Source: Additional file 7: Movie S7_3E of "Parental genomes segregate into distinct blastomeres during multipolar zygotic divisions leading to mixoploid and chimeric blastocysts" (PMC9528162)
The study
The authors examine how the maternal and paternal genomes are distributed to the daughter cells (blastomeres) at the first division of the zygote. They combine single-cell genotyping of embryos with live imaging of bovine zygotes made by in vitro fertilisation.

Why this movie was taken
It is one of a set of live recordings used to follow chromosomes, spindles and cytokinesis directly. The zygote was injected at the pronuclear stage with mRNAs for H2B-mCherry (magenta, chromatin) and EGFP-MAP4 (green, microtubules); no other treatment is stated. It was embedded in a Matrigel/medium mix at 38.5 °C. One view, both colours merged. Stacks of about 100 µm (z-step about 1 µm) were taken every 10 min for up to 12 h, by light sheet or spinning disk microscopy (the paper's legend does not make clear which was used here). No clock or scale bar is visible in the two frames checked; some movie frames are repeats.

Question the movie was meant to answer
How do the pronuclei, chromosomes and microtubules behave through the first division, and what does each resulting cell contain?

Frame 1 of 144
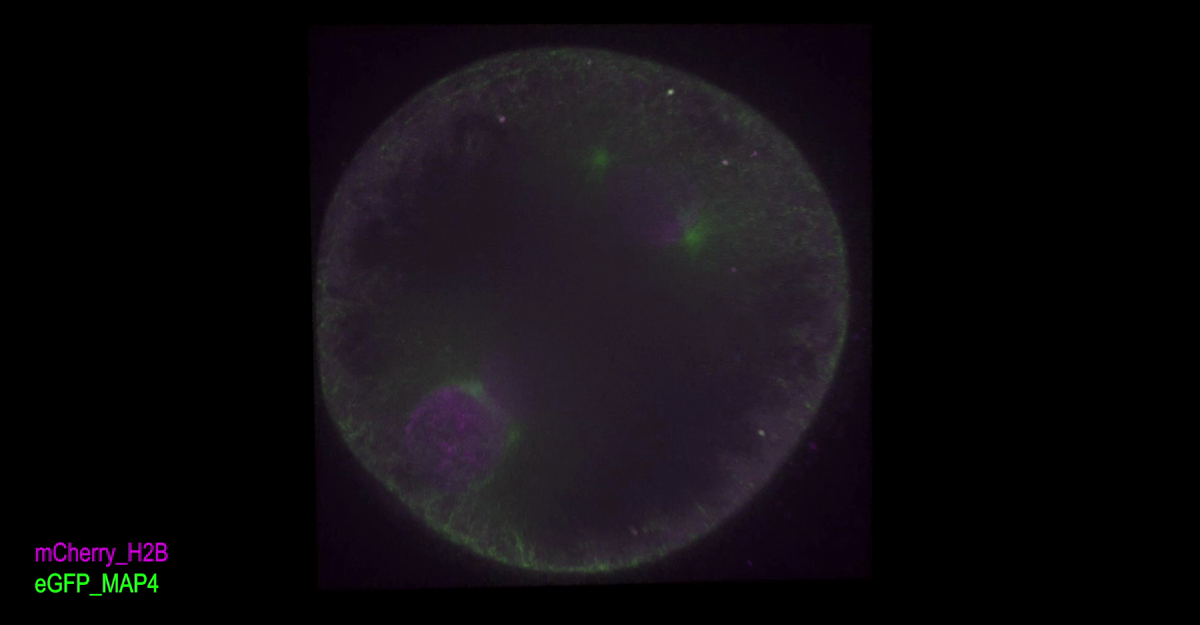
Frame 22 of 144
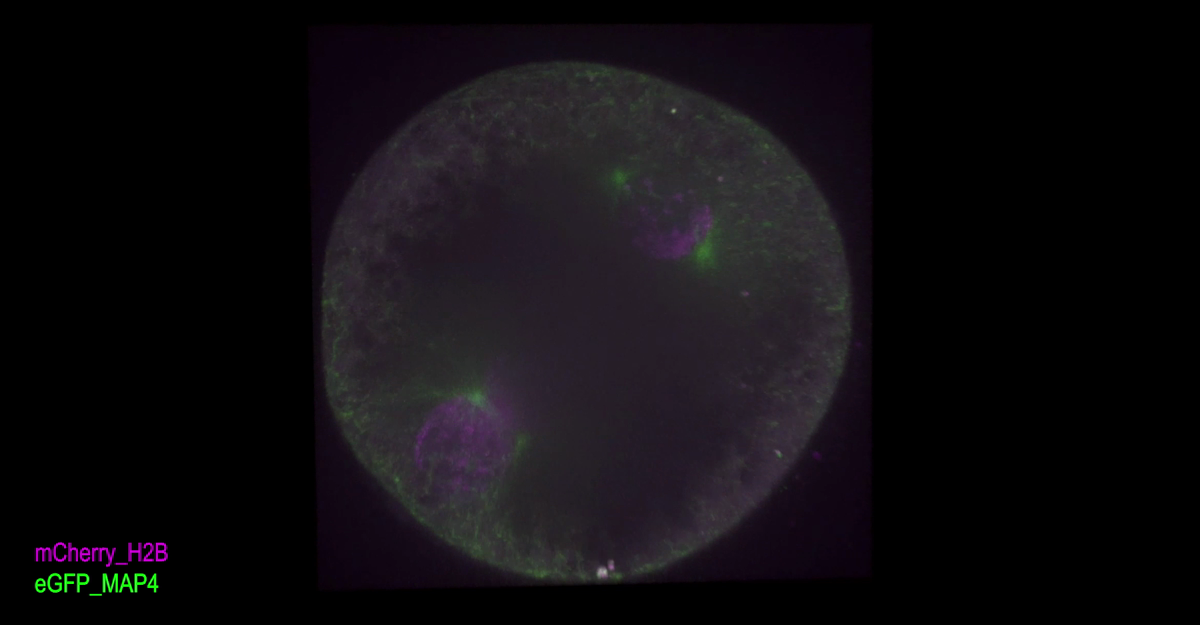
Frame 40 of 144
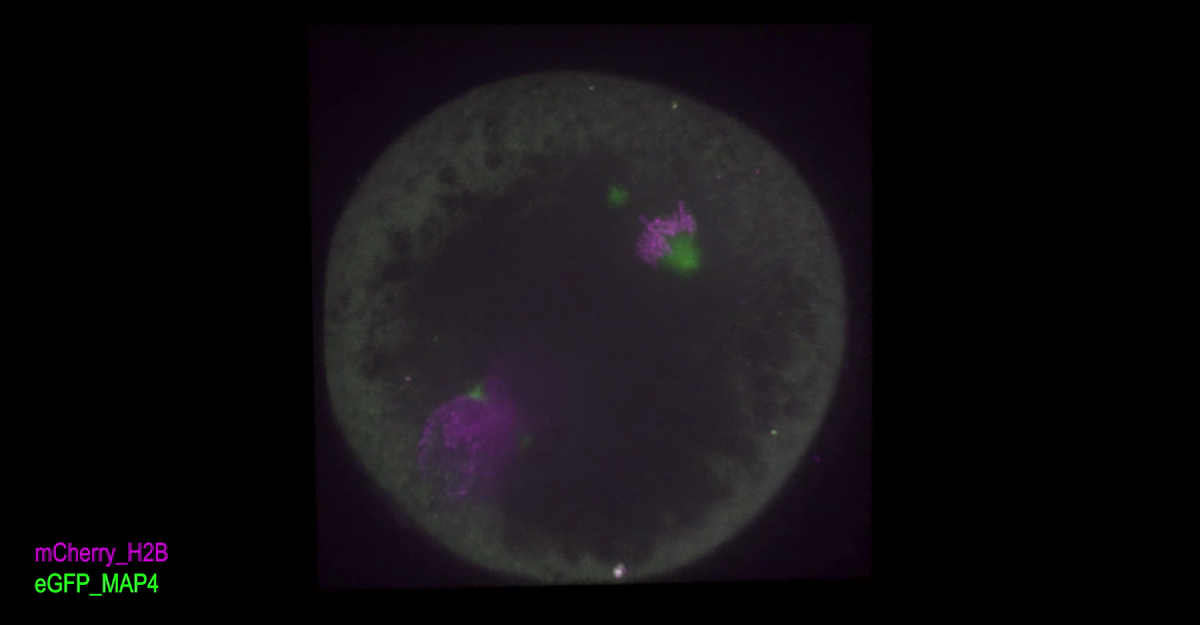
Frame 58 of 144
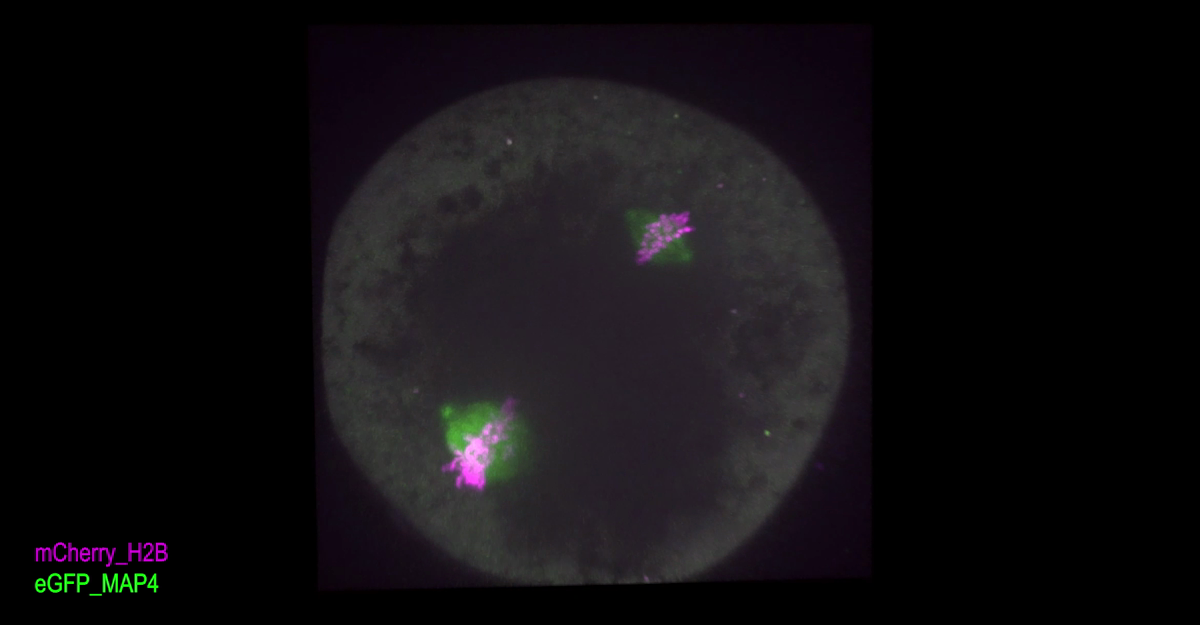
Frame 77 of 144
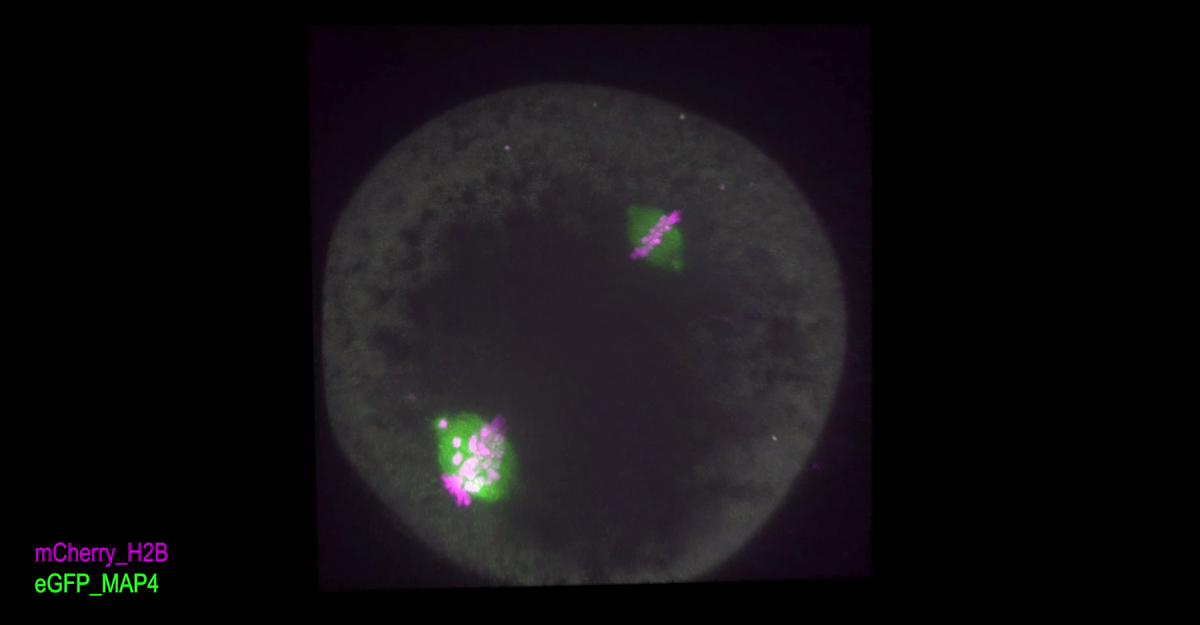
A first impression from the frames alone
Two spindles in one cytoplasm give a direct four-way cleavage in which whole genomes may go to different cells. Seen: two pronuclear regions, each with its own pair of MAP4 foci, never join. They build separate spindles, and four chromatin-containing compartments form in one round of cleavage. The distant pronucleus supplies only the distant spindle, so its two round daughter nuclei probably lack the cortical genome(s). Established: in cattle the sperm normally brings the centrioles, so four foci fit two sperm. Inference: if the isolated pronucleus has its own sperm-derived pair, it is more likely paternal, and its two daughters could be androgenetic while the cortical pair carries mixed, unbalanced genomes. That would be a one-step route to a chimeric or mixoploid embryo.

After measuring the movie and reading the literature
Two spindles split one cow egg into four
One fertilised cow egg built two separate division spindles and split straight into four cells with chromatin; two of them probably hold a single parent's genome, though this was not tested, and the source paper already reports all of this for the same movie.

What could not be tested comes first. This embryo was not genotyped, no centriole marker was used, and only one rendered view exists. So which parent each genome came from is inferred.

What is seen, in one zygote, is clear. Two chromatin sites lie far apart, each with two microtubule foci before nuclear breakdown. The distant pronucleus condenses first and its two foci become the poles of a small, ordered spindle. The cortical site looks like two overlapping pronuclei, breaks down later and builds a large, poorly aligned spindle. At frame 77 the distant plate is narrow (s.d. 19.1 by 4.6 px) and the cortical mass broad (23.0 by 16.6 px), about 290 px apart. Both enter anaphase at about frames 95-99. The cortical division leaves stray chromosomes. Four of four cells hold chromatin by frame 142.

The main refuter is exchange of chromatin between the sites. In the middle of the corridor between them, 0 of 32 time points showed a chromosome-like spot, while an added spot was found at 32 of 32. Against this, the detector is weak for uncondensed chromatin and blind to depth.

In the other movies, S5 and S6 (2 of 4 opened) have two separate sites but give three cells; S3 and S4 have one spindle. The four-way case is a single embryo here, and one of 55 imaged in the paper.

The two distant daughters are probably mono-parental. 'Androgenetic' is weaker. Four foci fit two sperm, but in cattle both centrosomes can sit on one pronucleus and spindles take up whichever lie nearby. The weaker cortical focus was seen by eye only. Brightness gave no help: the cortical-to-distant ratio ran from 1.1 to 8.2. The first reader's 'two pronuclear regions' are three pronuclei to the authors.

The paper states the main points for this very movie: an additional mono-parental spindle beside a biparental one in a three-pronuclear zygote, giving two mono-parental cells and two biparental cells with micronuclei. Its genotyped embryos E14 and E21 show two androgenetic and two biparental cells by an added paternal spindle, and it discusses mixoploidy and chimerism. The nearest other paper I opened, PMC8563290, covers dual spindles in zygotes screened against polyspermy. What I did not find in print is the pairing of foci at each site, a small detail. The finding is correct and already published in its source, so it scores low.

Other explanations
1. Isolated pronucleus is maternal and picked up a centrosome pair; two paternal pronuclei lie at the cortex. For: in cattle spindles take up nearby centrosomes, both can sit on one pronucleus, and spindles form without them (PMC8563290); a private maternal spindle is inferred in E25. Against: E14, E21 and E15 have the added spindle paternal. About 20%.
2. Two-pronuclear monospermic zygote whose dual spindles failed to merge. For: very distant pronuclei occur in such zygotes; my count of pronuclei at C is by eye. Against: two foci at each site, double-looking mass at C, authors' 3PN count. The D daughters would still be mono-parental. About 5%.
3. Chromatin exchange hidden by depth. For: single view, opaque centre, detector weak for uncondensed chromatin. Against: 0 of 32 time points in the corridor; distant chromosomes gather on one plate. About 5%.
4. Rendering or splice artefact. Against: continuous over 40 time points and printed as Fig. 3E. Below 1%.

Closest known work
PMC9528162 (source, opened): same embryo, same reading, with genotypes of sibling embryos; left over is only the two foci per site. PMC8563290 (opened, passages around search words): dual spindles in bovine zygotes with paternal centrosomes, distant pronuclei, variable centrosome allocation; fixed zygotes were screened by single sperm flagellum or diploid DNA volume, so dispermy is not its subject. PMC11199590 (abstract only): human two-pronuclear first-mitosis spindle shape and multinucleation. Earlier reports of additional spindles in 3PN bovine, human and monkey zygotes are cited in the source Discussion; I did not open them.

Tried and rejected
H2B ratio C/D as ploidy: about 1.1 (frame 43), 2.6 (frame 51), 8.2 (frame 95); depth, clipping and bleed-through dominate. My earlier draft gave only the 2.5-8 part of this range. First script used wrong coordinates and was replaced. Automatic focus count at C missed the weak focus and picked cortical microtubules. First corridor test had no positive control, repeated with added spots; frames after 113 left out because the embryo turns and furrows. Nuclear area at frame 142 for one D daughter (875 px) is clipped by threshold, so frame 131 is used.

